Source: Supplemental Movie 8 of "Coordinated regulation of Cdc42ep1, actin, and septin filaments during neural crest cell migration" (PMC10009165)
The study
The authors use cranial neural crest explants from Xenopus laevis embryos, cultured on fibronectin-coated dishes, to ask what septin filaments and the Cdc42 effector protein Cdc42ep1 do in cell migration.

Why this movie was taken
It belongs to a set of live recordings of actin filaments in migrating neural crest cells: control, Septin7 morpholino, Cdc42ep1 morpholino, or lower doses of both. This one should be the cell receiving 10 ng of Septin7 morpholino, which blocks translation of the septin subunit Septin7. The file number points to this condition, but the other movies in the set have the same length and interval, so the treatment is not fully certain. The single grey channel shows actin filaments, most likely labelled with GFP-Utrophin, the paper's live actin marker; the caption does not name it. Spinning disc confocal, one panel, one frame every 2 min for 1 hour (printed clock 0 to 60 min). Scale bar 20 µm.

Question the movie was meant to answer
How do actin filaments, cell edge and cell position behave over an hour in a neural crest cell with reduced Septin7?

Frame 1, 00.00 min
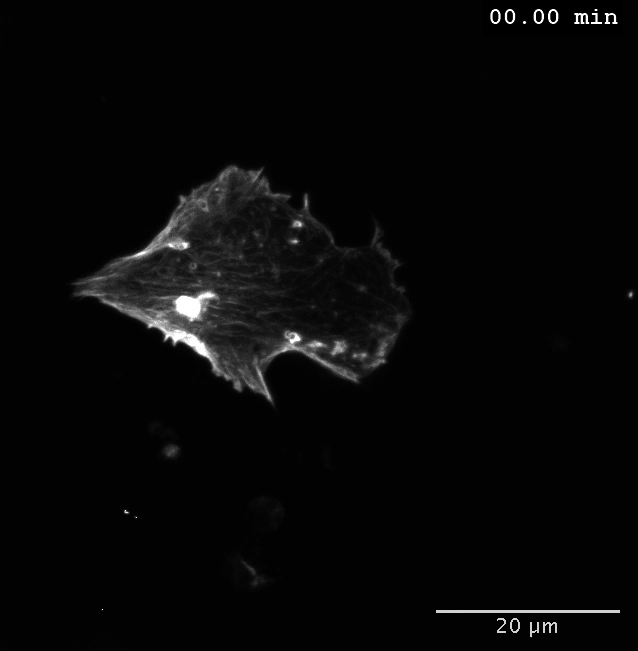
A cranial neural crest cell, one of the migratory cells that in the embryo leave the neural folds to build the face, is crawling alone on fibronectin. Such cells normally move by polymerising branched actin into a lamellipodium at the front, gripping fibronectin through integrins, and using myosin to pull on bundled actin and free the rear. Septins form filaments that can associate with actin and membrane, and Cdc42ep1 binds septins downstream of Cdc42. Lowering Septin7, probably the treatment here, should test whether septins help organise the actin that shapes and moves the cell.

At the start the cell is well spread, about 37 µm long, and already asymmetric. Fine actin bundles run from a tapered, probably adherent tip toward a broad opposite end, which suggests tension along that axis. The tip looks like a tail and the broad end like a front, but one frame cannot show direction. Thicker actin lines the inward-curving edges between pointed corners, as expected where contractile cortex spans anchored sites. Protrusion looks patchy: short spikes and small ruffles dot several margins rather than one continuous lamellipodium. Actin also gathers in a large dense mass and several small rings and clumps, possibly ruffles or actin-coated vesicles. Without a control, none of this can be assigned to Septin7 loss.

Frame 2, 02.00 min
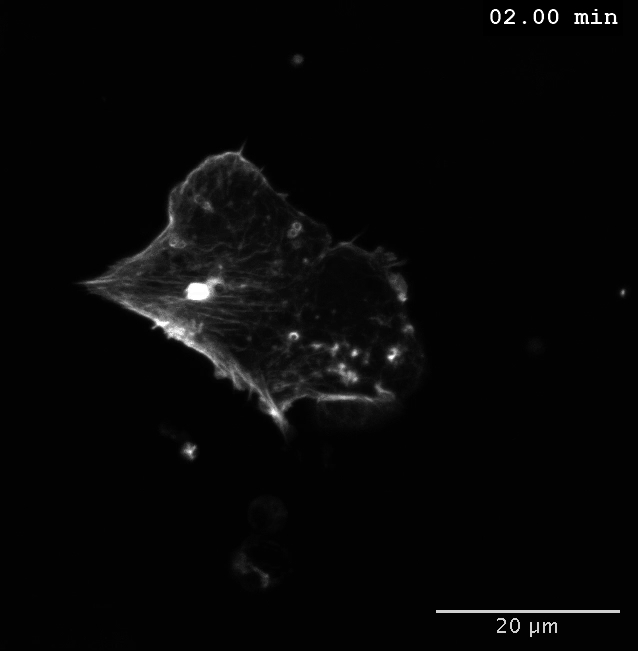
The cell is pushing its broad end outward while the tapered tip stays anchored, which strengthens the front-and-tail reading. Growth is uneven. The inward curve on the lower margin has mostly filled in, with its edge advancing about 5 µm in 2 min, and the neighbouring pointed corner has extended. The far end gained only 1 to 2 µm. Branched actin polymerisation probably drives this, and a very faint sheet beyond the bright lower bundle may be thin new lamella or a bleb that has not yet built a cortex.

The upper lobe has swapped its ragged, spiky margin for a smooth, rounded actin rim about 2 µm further out, as if local protrusions merged into one broader one. The tip has shifted inward by only about 1 µm, and the bundles running from it persist, so tension along that axis probably continues.

One actin ring that sat at the lower edge is now well inside the cell because the margin advanced past it; the ring itself moved no more than about 0.5 µm. A ring with a dark centre could be an actin-coated vesicle such as a macropinosome, but staying put while the edge swept past also fits actin gathered around something fixed beneath the cell.

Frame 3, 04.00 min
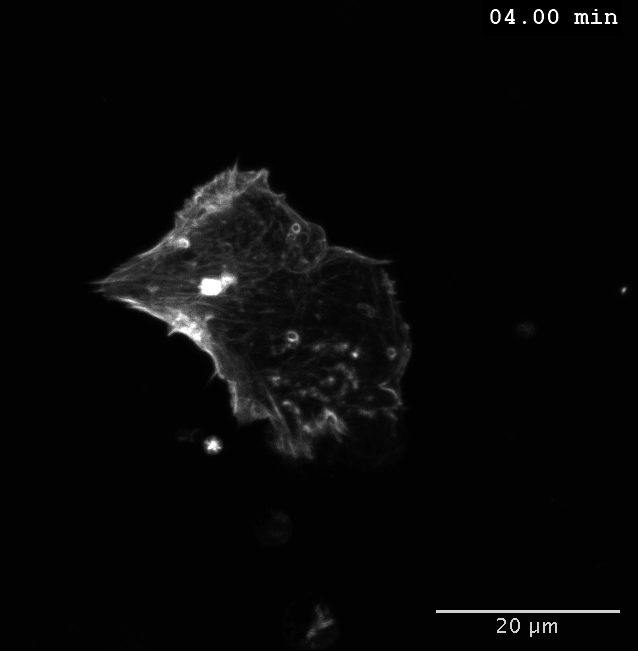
The cell is now redirecting its protrusion: the lower side of the broad end is advancing while the far edge has slipped back 1 to 2 µm, so the front is less fixed along the tail axis than I suggested. The straight actin bundle that lined the lower margin is gone, replaced by wavy ruffles and short bundles reaching up to 6 µm further out. Part of this probably reflects actin filling the faint sheet seen earlier; a new faint, rounded sheet now lies beyond the ruffles. The old pointed corner has broadened into a spread margin.

The tail tip and the dense actin mass have both moved about 1.5 µm forward, consistent with contraction at the rear. The upper lobe's smooth rim was short-lived; it has pulled back about 2 µm into a dense, spiky band, suggesting that its protrusion stalled.

A clump near the far edge now appears as a ring at the same spot, which could be a ruffle closing into a vesicle or actin collecting around a fixed point; the central ring has not moved either. A new rounded, actin-outlined compartment, about 4–5 µm wide and holding small rings, could be a bleb, a closing ruffle or a large vacuole.

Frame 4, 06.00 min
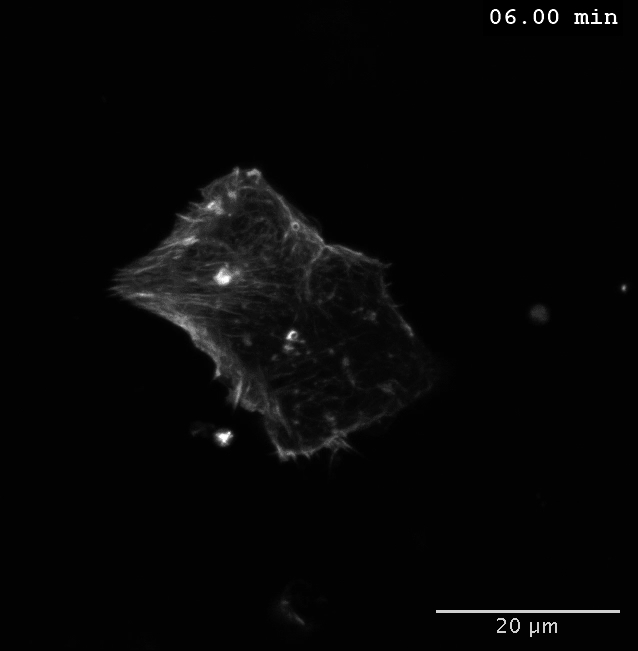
The cell is pulling up its rear while its protrusion moves to the far corner of the broad end. The tail tip has advanced about 2 µm and split into a brush of parallel actin bundles, as expected if myosin tension draws the rear forward while several small adhesions still hold. The dense actin mass moved only about 1 µm and shrank to roughly a third of its area, which could be disassembly or a slight focus change.

The ruffles on the lower side have vanished, leaving a thin, nearly straight actin-lined edge with fine spikes. The faint sheet beyond it is gone too, so this protrusion probably collapsed and the spikes may be retraction fibres, though filopodia would look similar. The adjoining far corner has advanced 3 to 4 µm as a thin, actin-poor sheet.

The rounded compartment has flattened into a taut margin with an actin strand running inward from it. This favours a short-lived bleb or ruffle over a stable vacuole. The ring near the far edge is not visible now, while the central ring persists in place.

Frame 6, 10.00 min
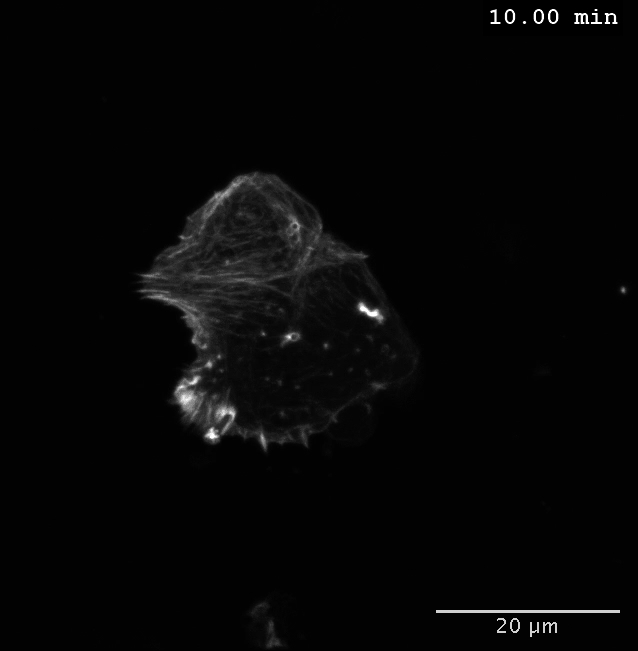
The cell is shortening along its tail axis and has switched its strongest protrusion to the flank beside the tail. The tail tip advanced nearly 3 µm, mostly in the last 2 min. Its parallel bundles persist, consistent with myosin pulling against adhesions that slip or release. The far corner's earlier advance did not last: it fell back about 2 µm.

The lower flank first pulled inward, then burst outward by 4 to 5 µm within 2 min, forming a fan of radial actin bundles with dense clumps and a hairpin fold. Rapid actin assembly with ruffling is likely. The fan now touches an actin-bright particle outside the cell, so contact may have triggered it or the cell may be engulfing it, but uptake is not seen.

The dense mass near the tail has gone. Near the far edge, an oval actin ring gave way to a bright rod, perhaps a collapsing vesicle or folding ruffle. Faint rounded outlines beyond the lower margin may be blebs. Protrusion therefore remains brief and poorly fixed in direction.

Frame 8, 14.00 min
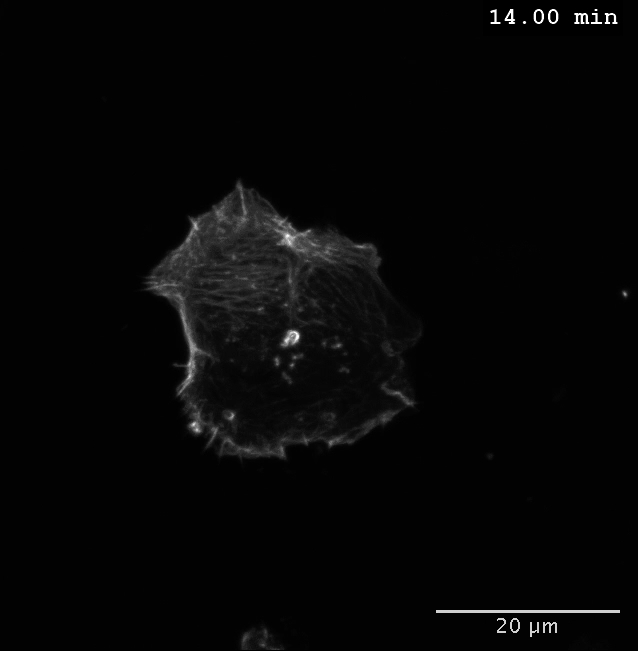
The cell has let its flank burst subside and is now spreading along the lower far margin, so protrusion has changed site again. Within 2 min the dense fan beside the tail dimmed, and a taut actin bundle replaced much of that ruffled flank, consistent with contractile cortex between anchored points. The fan's hairpin fold gave way to a small ring at the same spot just inside the edge. This could be a ruffle closed into a macropinosome, or actin around something fixed beneath the cell; fluid uptake is not shown.

The lower far margin advanced about 3 µm. Actin now lines an edge where only faint rounded outlines lay earlier, so blebs or thin lamella probably gained a cortex.

The upper lobe lost its smooth dome, withdrew nearly 3 µm and drew into spiky corners. Bundles converge on a new bright focus beside it, probably a site of contraction. The tail barely moved. The rod vanished, while the central ring brightened in place and actin puncta gathered nearby, perhaps through renewed local assembly.

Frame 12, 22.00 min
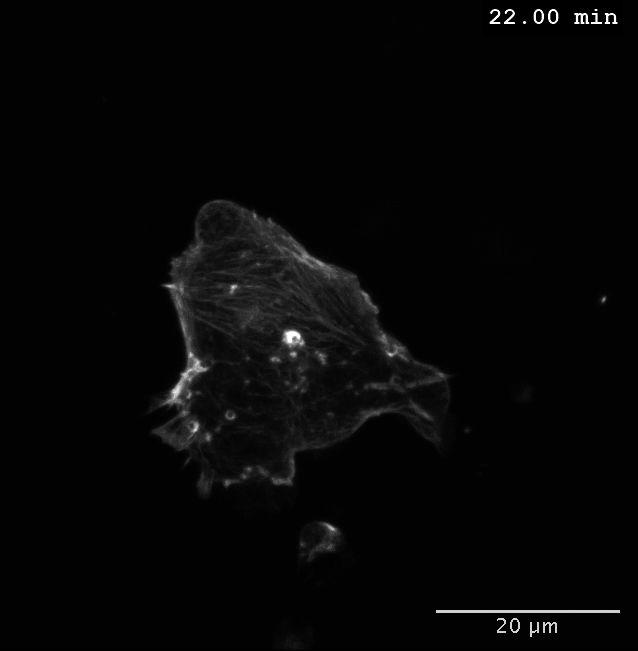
The cell is reorienting: its tail keeps contracting while new protrusions reach out at the far corner and along the lower margin. The tail moved in 2 to 2.5 µm and its brush thinned to one main spike, so some adhesions there probably released. The shorter bundles became a longer array slanting toward the far corner, where two actin-rich arms grew about 4 µm and a thin sheet then filled the gap between them. The lower margin gained the most area, moving out about 5 µm, first as a faint bulge and then with an actin-rich edge, as blebs do when the cortex rebuilds. The upper far edge briefly smoothed into a dome, then drew back about 4 µm to a taut, bundle-lined edge, and the bright actin focus was lost there.

Beside the upper lobe, a dim rounded swelling grew to about 5 µm in 2–4 min, probably a pressure-driven bleb.

The central ring has now held one spot, within about 0.5 µm, for over 20 min while the edges moved around it. New macropinosomes leave their actin coat behind before they mature (PMC8590015), so an ordinary one is unlikely. Actin around an adhesion or particle fixed to the substrate fits better; a single podosome fits less well, since its core is filled with actin (PMC3921150).

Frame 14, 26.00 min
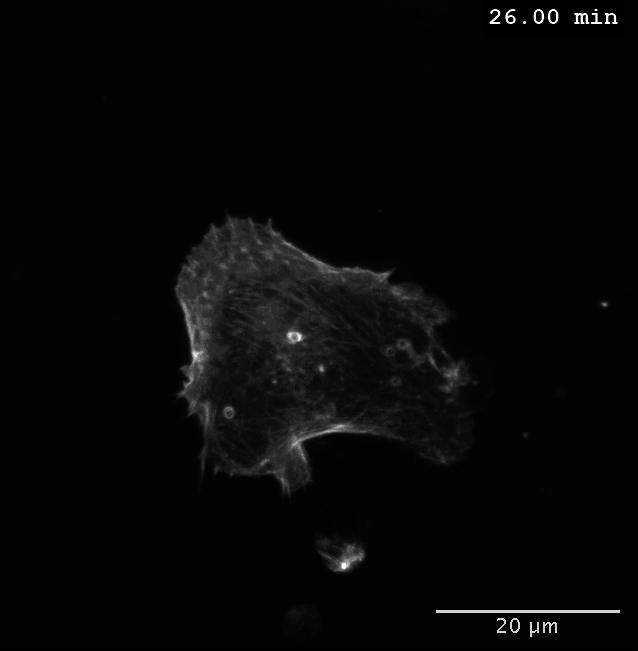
The cell is committing more of its protrusion to the end away from the tail, making this the clearest forward advance so far. Its far corner, two narrow arms at 22 min, pushed out about 4 µm as a ribbed, actin-rich sheet, then dimmed and slipped back about 2 µm. The adjoining upper far edge moved out about 6 µm, mostly in the first 2 min. A curled ruffle there gave way to a small ring among others just inside the edge. One of these rings lies where a ring stood at 4 and 8 min, before the edge withdrew to that spot and returned, so the rings more likely mark fixed points on the substrate than vesicles formed at the front. A faint bulge beyond may be a bleb.

The rear released its last main spike and moved in 1–2 µm, and the fan below it withdrew about 4 µm. The lower margin tightened into a thick concave bundle, probably contractile, ending at a corner that ruffled and became a narrow flap. The bleb-like swelling beside the upper lobe was replaced by a spiky margin with actin-rich ribs, consistent with cortex rebuilding. The slanting bundles faded, through disassembly or a focus shift, and the central ring persists, dimmer.

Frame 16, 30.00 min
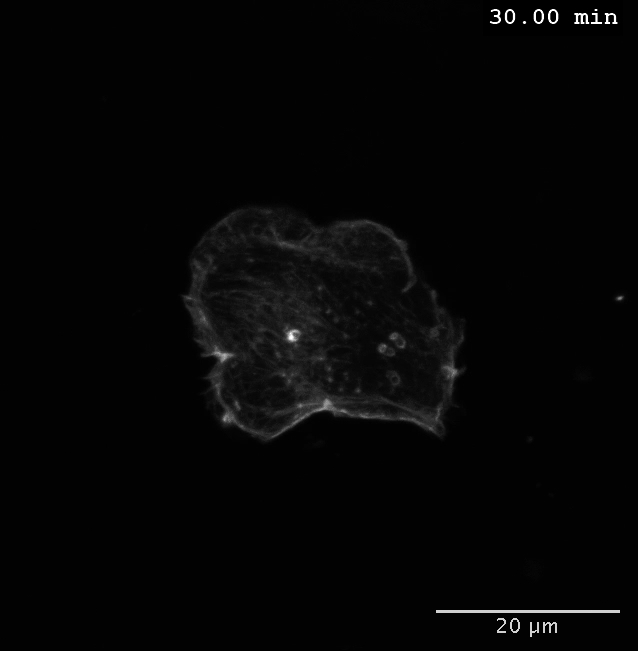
The cell has abandoned the forward push I described as a commitment to the far end and now protrudes mainly sideways along its upper flank. A thin, actin-poor sheet first spread about 3 µm further at the lower far corner beside a dense folded ruffle. Within the next 2 min both were gone, leaving an actin-lined edge about 6 µm back at that corner.

The upper flank first tightened into a concave bundle, then bulged outward about 4 µm. That bundle seems to remain inside the new margin, so the membrane probably advanced past it as a bleb that rebuilt its cortex, or as a broad lamella. The spiky upper lobe became smooth too.

The lower flap and the margin beside it withdrew 4 to 6 µm. Bright actin foci now pin notches there and near the tail, as expected from contraction. The slanting bundles reappeared before fading again, so they are dynamic or moving through focus. The central ring persists. The three far rings keep their places while the edge falls back, and each gains a second, partial ring on the same side; nearby puncta and edges stay single, so actin is probably being dragged off or rebuilt around these fixed points.

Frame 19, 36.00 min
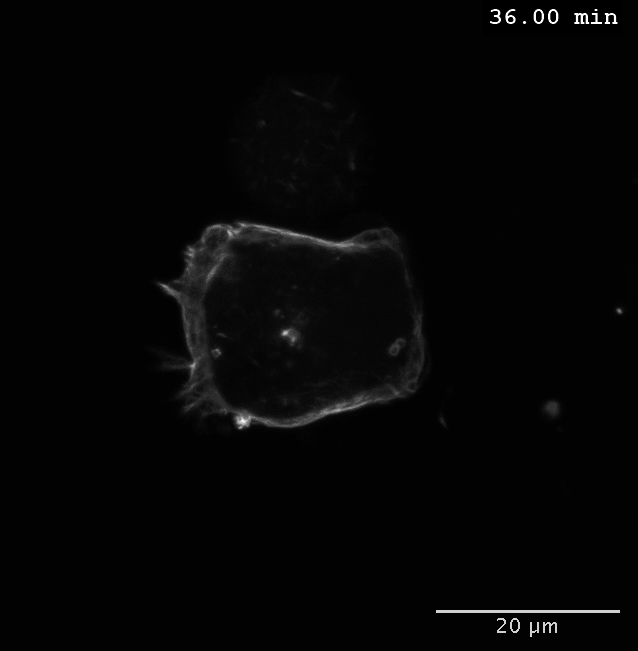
The cell is losing its original polarity: the far end is retracting while protrusion breaks out on the old tail side, so "front" and "tail" now name starting positions only. The far edge pulled in about 4 µm, and its lower corner drew out to a point before withdrawing, leaving a thin remnant that may be a retraction fibre. On the tail side, a round bleb-like lobe emerged and was followed by a larger, faint one. Both gave way to a thick actin rim with spikes, probably retraction fibres in part, but the lower fan grew from a nearly smooth edge, suggesting new assembly.

The upper flank's domes collapsed onto a taut concave bundle, consistent with cortical contraction. Slanting bundles sharpened, then vanished with most interior actin, probably because focus rose above the basal network. The central ring persists.

An actin-bright clump now touches the lower margin, and a faint 15 µm disc with short actin bundles has appeared beyond the upper flank, perhaps another cell.

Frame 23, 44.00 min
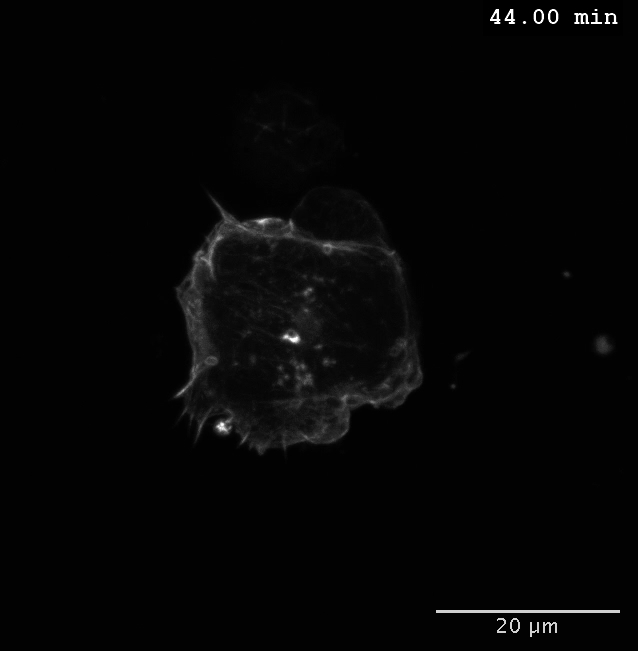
The cell is pushing out lobes repeatedly without travelling: protrusion jumps between sites along the upper flank, while the main body stays nearly in place. Rounded lobes, some 5–10 µm wide, appear and vanish within single 2 min steps, with a new one often beside the last. Some start nearly actin-free, others carry an actin rim, and the cell falls back to taut bundles. This fits blebbing, in which pressure lifts membrane from cortex and rebuilt actin pulls it back.

The tail-side spur lengthened about 3 µm, then withdrew about 5 µm. The lower margin made and lost one lobe, then a narrow flap gave way to a broad, spiky sheet, probably mixing bleb and lamella. The actin-bright clump now lies free outside it, so engulfment looks less likely.

Inside, fine bundles reappeared and puncta clustered below the central ring, through assembly or returning focus. The ring itself has brightened on one side but not moved, which argues against comet-driven transport.

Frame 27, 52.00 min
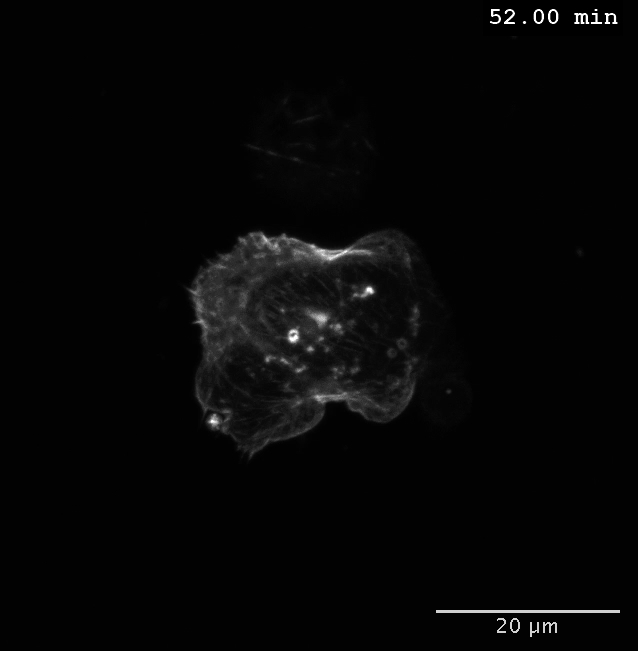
The cell is tightening across its middle while both ends keep bulging. Notches formed at 46–48 min on the upper and lower flanks and now face each other, each lined by a thick actin bundle about 15 µm apart. They could be ordinary contractile bundles between lobes, or an early cleavage furrow, since dividing cells round up, bleb at their poles and assemble actin at the equator. Without a chromosome marker, only further ingression would favour division.

Blebbing continues: the upper lobe collapsed by 48 min, and another swelled at 50 min with fine actin inside, then shrank. A faint round lobe now sits beyond the far corner.

On the old tail side, the actin rim widened inward from about 3 to 6 µm while the spur withdrew, suggesting meshwork assembly rather than advance.

The central ring stays put. A new bright patch arose beside it, and a comet-shaped focus appeared last, possibly a vesicle with an actin tail, though motion is unproven. The clump touches the margin again, so engulfment remains open.

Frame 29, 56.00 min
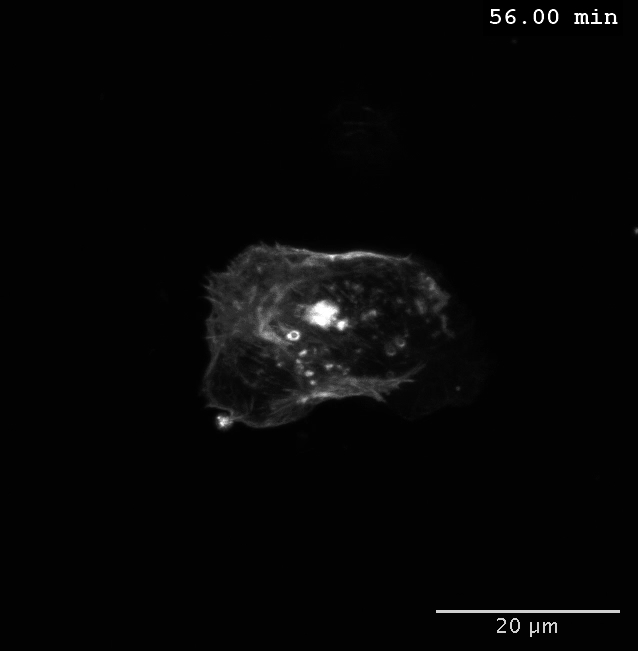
The cell is smoothing its flanks and channelling protrusion back toward the far end, which weakens the cleavage-furrow reading. The facing notches flattened because the lobes beside them withdrew, while the gap between them stayed near 15 µm instead of closing. They were more likely contractile bundles between blebs. On the lower flank, the lobe shrank to a folded remnant by 54 min and then gave way to splayed bundles reaching toward the far end.

That end advanced about 2 µm. A broad, actin-poor lobe now lies beyond a broken actin line, as expected where membrane lifts off the old cortex. The old tail side pulled in by 1 to 2 µm, carrying the attached clump with it. The clump is tethered but not engulfed.

The patch beside the central ring grew into a dense mass about 3 µm wide within 2 min. The ring stayed sharp, so this is probably new actin assembly rather than a focus shift, perhaps on clustered vesicles or in a dorsal ruffle. The comet-shaped focus vanished meanwhile.

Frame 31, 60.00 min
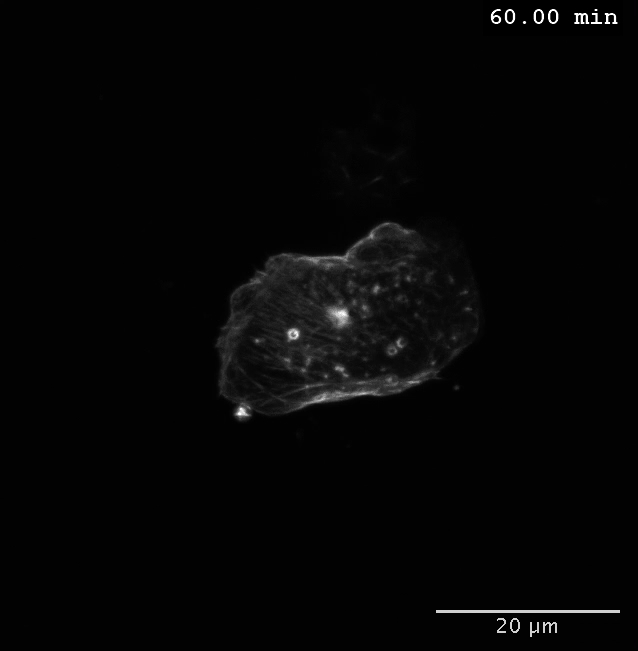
The cell ends the hour still blebbing and contracting, with no settled front. The far lobe I described as advancing pulled back by 58 min, by nearly 5 µm at its lower corner, leaving an actin-rimmed edge, as blebs do when the cortex rebuilds. By 60 min a new lobe had bulged about 3.5 µm from the upper flank, beside a notch, and a thin, actin-poor sheet next to it carried the upper far corner outward again. The lower flank's splayed bundles joined into one long marginal bundle as the thin lobe beyond it withdrew. The facing notches did not return, so division is unlikely.

The old tail side moved in another 1.5 to 3 µm, taking the clump with it; the clump remains outside, so engulfment did not occur. Fine parallel bundles now replace the meshwork there, through remodelling or focus nearer the substrate. The dense mass lasted through 58 min, then shrank and dimmed, consistent with disassembly, while the central ring stayed sharp.

Over the hour the cell shortened from about 37 to 29 µm, mostly by losing its tail. One cell of uncertain treatment cannot show that this instability comes from Septin7 loss.

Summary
This neural crest cell changed shape through competition between actin assembly pushing the edge out, contractile bundles drawing it in, and adhesions deciding which part held. Assembly, contraction and adhesion are inferred here, since only actin is seen. At 0 min the cell was stretched, with bundles running from a tapered tail to a broad end. From 2 to 30 min protrusion kept changing site: lower margin, far corner, flank beside the tail at 10 min, lower margin and far corner at 22 min, far end at 26 min, upper flank at 30 min. Meanwhile the tail was drawn in, splitting into a brush at 6 min and releasing its last main spike by 26 min. By 36 min the far end had retracted too. Rounded, often actin-poor lobes had appeared singly from 8–12 min; from 30 min they came and went almost every frame, probably as blebs, from edges lined by thick bundles. Facing notches at 46–52 min flattened by 56 min, so the cell did not divide. It ended compact, still blebbing.

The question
The movie answers this partly. Actin stayed abundant and reorganised within minutes: axial bundles (0, 6 min) gave way to marginal bundles and puncta (44 min), with fine parallel bundles still present at 60 min. The edge protruded repeatedly, but no site stayed dominant (6, 26, 44 min). The cell did move: its outline shifted about 10 µm toward the far end. Tail loss accounts for most of this, since the rear came in about 16 µm and the far edge gained a net 7–8 µm, while length fell from about 37 to 29 µm. Spread area rose from about 540 to 710 µm² at 24 min, then fell to about 455 µm².

The study's control recording (Movie 7) shows a cell with long, straight stress fibres, a spiky margin, a tail held until about 50 min and no comparable large, actin-poor lobes. The recording listed for 10 ng of Cdc42ep1 morpholino (Movie 9) shows a rounder cell with few straight bundles and even larger lobes. Unstable edges and blebbing therefore fit a disturbed septin–Cdc42ep1 system, but with one main cell per condition and an uncertain treatment here, they cannot be assigned to reduced Septin7.

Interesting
The small actin rings mark fixed points. The central ring stayed within about 0.5 µm of one place for nearly the whole hour while the cell moved over it. A far ring seen at 4 and 8 min was back at the same spot from 24 min, after the edge had withdrawn to it and returned, and its neighbour appeared only when the cell covered that spot again. A ring near the lower flank, seen from 14 to about 28 min, was missing at 32 min when the edge had retreated past it. Free vesicles would drift, so I favour actin assembling around adhesions or particles stuck to the dish. A single podosome fits less well because its actin fills the core (PMC3921150). Fairly sure they are anchored, unsure to what. Test with vinculin, cortactin, a membrane marker and reflection imaging.

Lobes came to dominate as the cell compacted. Septins are reported to support cortical integrity in T cells, so weak cortical support is possible, but so is failing adhesion or light damage. Fairly sure of blebs, unsure of cause. Test with membrane and myosin markers, blebbistatin, lower light, more control cells and Septin7 rescue.

A dense actin mass about 3 µm wide formed within 2 min, between 52 and 54 min, held through 58 min, then dimmed by 60 min. It could be a dorsal ruffle or actin on clustered vesicles. Low confidence. Test with z-stacks, faster imaging, fluorescent dextran and Arp2/3 inhibition.

